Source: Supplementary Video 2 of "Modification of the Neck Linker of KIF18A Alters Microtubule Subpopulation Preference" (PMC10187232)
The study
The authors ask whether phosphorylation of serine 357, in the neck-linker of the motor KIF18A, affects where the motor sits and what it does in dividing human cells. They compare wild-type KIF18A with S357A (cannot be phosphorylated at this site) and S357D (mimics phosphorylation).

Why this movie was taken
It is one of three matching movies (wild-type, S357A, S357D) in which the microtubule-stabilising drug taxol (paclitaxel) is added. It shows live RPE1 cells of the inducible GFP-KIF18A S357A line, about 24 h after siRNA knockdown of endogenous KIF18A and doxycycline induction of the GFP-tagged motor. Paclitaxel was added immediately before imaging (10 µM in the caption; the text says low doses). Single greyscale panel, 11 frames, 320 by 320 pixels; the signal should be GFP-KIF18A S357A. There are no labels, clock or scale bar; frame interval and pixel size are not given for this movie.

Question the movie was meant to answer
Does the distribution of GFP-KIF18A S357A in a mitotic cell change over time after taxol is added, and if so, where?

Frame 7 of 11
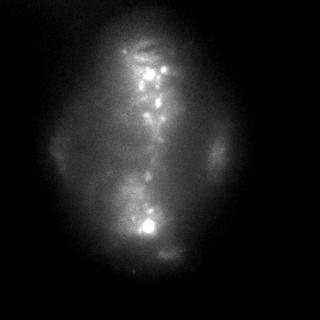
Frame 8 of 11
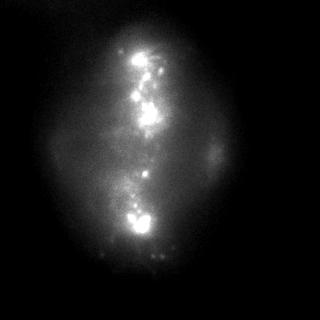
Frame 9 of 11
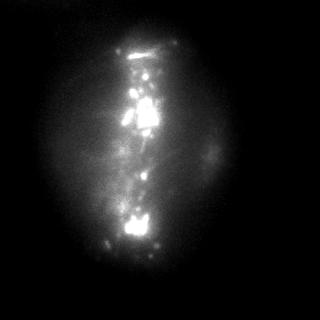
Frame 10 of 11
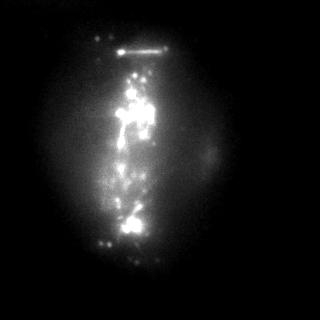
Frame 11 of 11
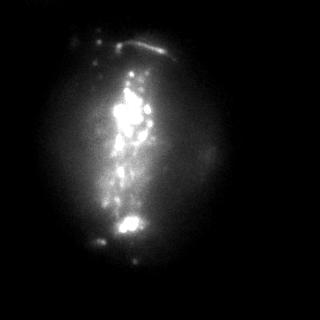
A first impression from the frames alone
A detached microtubule-like bundle spans the equator, lengthens, then bends. Frames: a round focus (8) is replaced by a thick wedge-like bar (9), a longer thin straight line with a bright end (10) and an outward arc with its brighter spot near the other end (11). A dark gap separates it from the main band, and its length is roughly the width of that band. Inference: the matching length suggests an overlap-like bundle of antiparallel microtubules, resembling a midzone bundle formed without visible anaphase, rather than a kinetochore fibre. The bend could be buckling under compression or guidance along the cortex. The bright-spot switch would fit mixed polarity, or simply a change of focus.

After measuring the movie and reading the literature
Peripheral KIF18A-coated line bridges two spots after taxol
In the single cell filmed (1 of 1), about four minutes after taxol a thin line coated with the cell-division motor KIF18A appears at the spindle edge, first as a short bar, then straight between two pre-existing bright spots, then bent; whether it is a bundle of overlapping microtubules is untested because no tubulin was imaged.

What the line is made of was not tested: the cell has no tubulin, PRC1, kinetochore or membrane label, there is no S357A movie without taxol, and only one S357A cell was filmed. The claim I keep is narrow: in 1 of 1 cell, frames 9-11, a thin GFP-KIF18A line joins two spots at the spindle margin and is bent in the last frame.

After taxol, KIF18A gathers in the main equatorial band here. At its upper edge the line is a bar of about 2.2 µm in frame 9, straight and about 3.5 µm in frame 10, and an outward arc of the same span in frame 11. Scale and 30 s steps come from Supp Fig S2. From frame 10 it is about as thin as a single spot.

The first description needs corrections. The bright end in frame 10 sits on a punctum present since frame 7, and another punctum lies at the far end, so the line bridges existing spots. The switch of bright end is graded; the left spot dims but stays. There is hardly any lengthening from 10 to 11. Short bars also came and went in frames 3-6.

Several measurements go against an overlap that grows. The line lies 7-14 px to one side of the whole-band midpoint, with the offset increasing. Its fitted signal falls by about 19% while the whole image falls 8%. Its length matches both band width and known overlaps only loosely.

By eye, smooth lines occur in both S357D movies and neither wild-type movie, but the automatic detector fires in all four. The contrast is therefore unblinded and weak.

KIF18A on a non-kinetochore microtubule remains the best reading at about 60%: 35% antiparallel, 25% one polarity. The nearest opened work places KIF18A in metaphase bridging fibres, with PRC1 overlaps of about 4.5 µm in HeLa, so an anaphase-like midzone need not be invoked. Kif4A with PRC1 tags both ends of overlaps in vitro, a parallel only. The cause of the bend is open: the arc is not parallel to the haze outline, constant span does not decide on compression, and depth tilt is possible.

The source prints the bar and straight line in Supp Fig S2, unmarked, and not the bent frame. Passages read do not discuss them. Fig 1 was viewed; Figs 2-8 were not. Five searches found no matching sequence in open titles and abstracts. What is left as new is one unexplained line in one cell.

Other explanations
1. Peripheral or astral microtubule(s) of one polarity near the cortex (~25%, included in the 60%). For: many isolated peripheral puncta near it; the off-centre position. Against: spots at both ends, weak.
2. Kinetochore-fibre ends or a stretched pair at the plate edge (~10%). For: taxol drives KIF18A to kinetochore fibre ends. Against: continuous line with a dark gap from the main mass; no kinetochore marker, so inference.
3. Other or unidentified structure (~30%): membrane-linked, chance alignment of puncta with a filament, or a curved object tilted in depth.
The following concern the shape change and are not added to the above.
4. Refocus or rotation as main cause of thinning, apparent growth and bend (~25-30%). For: plane not stated, 30 s steps, falling haze, FWHM 5.95 to 4.77 px from 9 to 10. Against: left punctum already sharp in frames 7-9 (3.8-4.7 px); 10 and 11 have equal thickness. Tilt is not excluded.
5. Buckling under end-on compression (~20%). Span ~53 px in both frames with a 5% longer trace neither shows nor excludes it.
6. Cortical guidance (~20%). Convex in the same sense as the haze outline, but the gap grows from ~8-10 to ~16-18 px left to right, so not parallel; haze is no membrane marker.
7. Taxol crystal (<3%): crystals bind tubulin (PMC2194920, abstract only); this line bends and carries GFP-KIF18A.
8. Camera or splice artefact (<2%): present in three frames, two of them in the printed figure.

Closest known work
NEAREST OPENED: PMC7924949 (passages): KIF18A in PRC1-dependent metaphase bridging fibres; control half-overlap 1.8-2.0 µm. Same: motor, equatorial region, length range. Left as new: only one S357A cell in taxol with a thin GFP line in the margin that joins two spots and then bends; whether it is a bridging fibre is unknown.
PMC4728446 (passages): outermost metaphase overlaps 4.5±0.2 µm by PRC1 in HeLa, tied to kinetochore fibres. No KIF18A or taxol result in the passages read.
PMC6200392 (passages): PRC1-Kif4A antiparallel bundles in vitro with end-tags at both plus ends. Same: two bright ends. Differs: another kinesin, purified system.
PMC6337737 (passages): short neck-linker KIF18A on peripheral kinetochore fibres; taxol promotes end accumulation; fixed cells.
PMC10187232 (source, passages): S357D on peripheral microtubules.
PMC2194920 (abstract only): taxol crystals mimic bundles.
Searches 24, 25, 30, 31 and 39 returned no report of this sequence; they cover titles and abstracts of open papers only.

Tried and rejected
Frame 8 focus as seed of the bar: link not secure. 'Centred on the equator', stated in my first draft: withdrawn, the line is 7-14 px right of the whole-band midpoint. Motor accumulation on the line: fitted signal falls 20685, 19115, 16841, though fitted lengths and saturation differ. Full refocus explanation for the bend: not supported by equal thickness in 10-11, but depth tilt is left open. Arc parallel to the outline: gap uneven. Line detector as a specific test: fires in 4 of 4 other movies including both WT, and misses most early short bars, so specificity rests on unblinded viewing. First puncta widths of 8-18 px were contaminated by background and replaced by planar-background fits. No further test was run at this revision; the call budget was used.

